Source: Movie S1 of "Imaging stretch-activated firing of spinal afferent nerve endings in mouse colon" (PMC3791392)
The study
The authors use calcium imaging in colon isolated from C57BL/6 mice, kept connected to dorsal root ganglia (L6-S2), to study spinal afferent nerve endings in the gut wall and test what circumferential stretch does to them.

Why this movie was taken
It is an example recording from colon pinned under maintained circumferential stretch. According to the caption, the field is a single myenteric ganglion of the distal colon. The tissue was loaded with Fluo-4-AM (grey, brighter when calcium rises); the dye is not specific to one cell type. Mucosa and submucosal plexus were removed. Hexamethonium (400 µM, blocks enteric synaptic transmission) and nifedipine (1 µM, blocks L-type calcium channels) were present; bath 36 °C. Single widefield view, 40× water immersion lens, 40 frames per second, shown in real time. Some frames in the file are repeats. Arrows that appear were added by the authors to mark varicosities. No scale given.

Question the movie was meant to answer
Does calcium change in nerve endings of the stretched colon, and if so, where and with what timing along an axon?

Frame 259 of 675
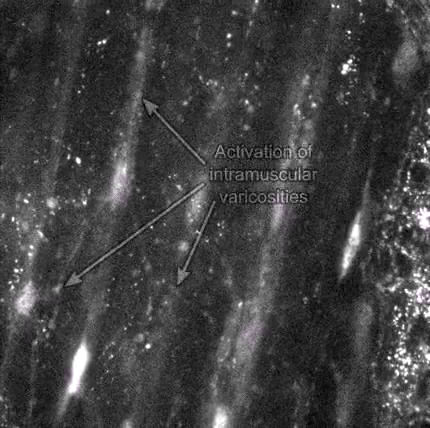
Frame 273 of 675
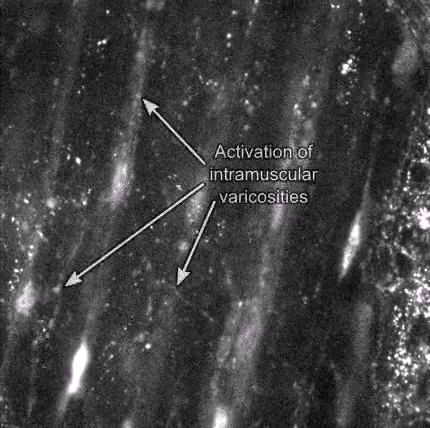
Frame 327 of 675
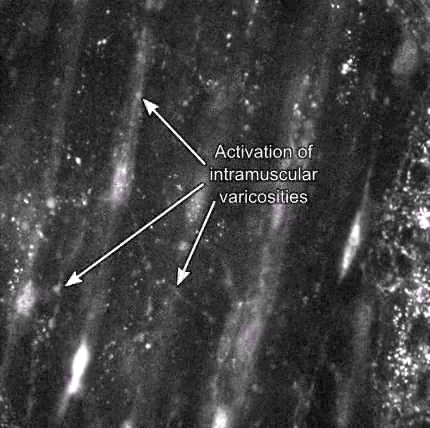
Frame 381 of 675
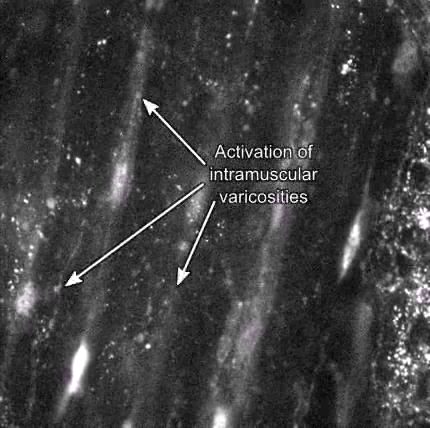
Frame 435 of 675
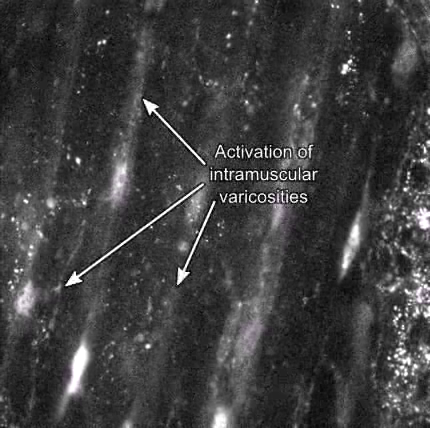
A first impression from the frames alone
A neighbouring axon fires on its own schedule, with a long plateau while the marked axon bursts and rests. Seen: this process and its aligned beads step up at about frame 349 while the marked axon is fading, stay bright through most of frames 381-521, then decline and do not join the burst at 547-571. Inference: a second axon probably discharges at a low sustained rate with its own threshold or adaptation. Adjacent strings changing in opposite directions argue against focus, bath changes or a shared tug. A plateau without clear steps could instead be slow calcium clearance or store release, which the notes do not exclude.

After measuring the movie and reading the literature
Two entwined gut nerve fibres fire independently
In one recording of stretched mouse colon, what looks like one beaded nerve strand contains two intertwined fibres that fire at different moments, one in separated bursts and the other repeatedly enough to stay bright for about 140 frames.

First, what could not be tested: no tracer, graded stretch, TTX or root stimulation exists for this field, so shared parentage, threshold, adaptation and afferent identity stay open. Two measurements also went against the first reading: the process the reader named is a mixture, and single re-rises during the plateau are weak.

When colon is held stretched, sensory fibres in its wall keep firing, and the paper stresses that all beads along one axon light up together. Does a process beside the left marked site belong to another fibre that fires on its own schedule?

Yes, in this one field. At frames 345-359 three of three beads of the second fibre brighten by 18-23 grey levels while nine of nine sites on the marked axon dim; at 545-571 the reverse happens. Steps in 474 background beads have a standard deviation of about 3. To avoid choosing beads that fit, I sorted further sites automatically on the first half only. In the later burst 23 of 23 marked-axon sites rise and 0 of 12 second-fibre sites do; 12 of 12 hold the plateau. Neighbouring sites going opposite ways exclude focus, tug and bath change.

The picture needs correcting. The upper part of the named process follows the marked axon and joins the last burst. The authors' left arrow points at a varicosity carrying both signals. The second fibre was already active near 227 and 311. The two are entwined, and both also appear in a separate strand at upper left.

The plateau is real: three of three beads hold 78-104% of their rise from 381 to 521, though isolated transients halve in 14-16 frames. Small re-rises are shared between the original beads and 12 held-out sites, including four on the separate strand (r 0.86 and 0.77, above every time-shifted control). Repeated discharge before calcium clears is thus the better explanation, but it is inferred; in single beads the re-rises often do not exceed noise, and store release is not excluded.

The nearest paper is the source itself. Its caption S1 reports two independent axons, but on-screen labels indicate that this caption belongs to the companion file, where my traces agree. The present field fits the caption of 'a single intramuscular' axon, so its second fibre is unreported, and none of the nine figures plots asynchronous axons. What remains new is small: a second, entwined, sustained fibre where one was described. Fibres differing in adaptation are known from nerve recordings.

Verdict: real, useful for drawing regions of interest, a new case of a known kind.

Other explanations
1. Focus drift, tug or bath change (about 1%). Against: neighbouring sites change in opposite directions at 2 of 2 events; drift under 0.5 px; 474 background beads do not follow.
2. Out-of-focus light or background subtraction (about 1%). Against: survives local subtraction; bead (47,334) has about zero A weight (-0.56) and B weight 7.9 beside A beads; held-out sites agree.
3. One axon with compartmentalised beads, or branches of one parent with separate spike initiation or conduction failure (about 5%). For: no tracing; A and B accompany each other in two strands, and traced intramuscular endings do branch in parallel. Against: B has its own transients while A is falling, and no fixed lead or lag exists.
4. Slow calcium clearance or store release for the plateau only (about 20%). For: CPA abolishes transients in this tissue; single-bead re-rises are weak. Against: B's own transients clear in 14-16 frames; re-rises are shared across sites and strands.
5. B is an enteric motor or other extrinsic axon (about 35-40%). For: dye is non-specific; 38% of stretch-activated endings answered dorsal root stimulation. Against: hexamethonium present; no activity in slack tissue in 70 recordings. Untested here.
6. Interstitial cell or glia (about 3%). Against: fine beaded form; distant beads and two strands rise together.

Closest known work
- NEAREST: PMC3791392 (source, opened). Same preparation, and caption S1 already states two independent axons. New here: a second fibre in the field captioned as a single intramuscular axon, entwined with it, and its sustained re-firing.
- PMC4226564 (opened by passages): traced spinal afferents in mouse colon branch and run in parallel in circular muscle. Same kind of anatomy; no activity. Keeps a shared parent possible.
- PMC6288476 (review, opened by passages): pelvic muscular afferents adapt more slowly to maintained distension than splanchnic ones. Differing discharge is known from nerve recordings, not as entwined endings.
- PMC6513768 (opened by passages): optical recording of colorectal afferent cell bodies in DRG; no endings.
- PMC4889576, PMC7991386 (search abstracts only): calcium imaging of peripheral axons and of DRG afferents.

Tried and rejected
- Focus, drift or display change as cause: rejected by registration and 474 background beads.
- Whole-process traces: misleading, because they mix A and B; replaced by single-bead traces.
- Seed beads alone as proof of re-firing: insufficient (2 of 3 pairs at p 0.045 and 0.061; single re-rises often within noise), so held-out sites were added.
- Fixed lead or lag between A and B: correlation -0.18 to +0.10 over 12 decoded steps each way; no coupling found.
- First component analysis of Movie 2: dominated by appearing arrows; replaced by single-site traces, of which two sites, (288,196) and (95,400), missed the axon and were flat.
- Possible third group on the right strand rising after about frame 460: 3 sites correlate 0.89-0.96, but others nearby do not, and a slow trend covers that side. Left open.
- Seconds: not converted, since frames repeat and the file rate is unknown.

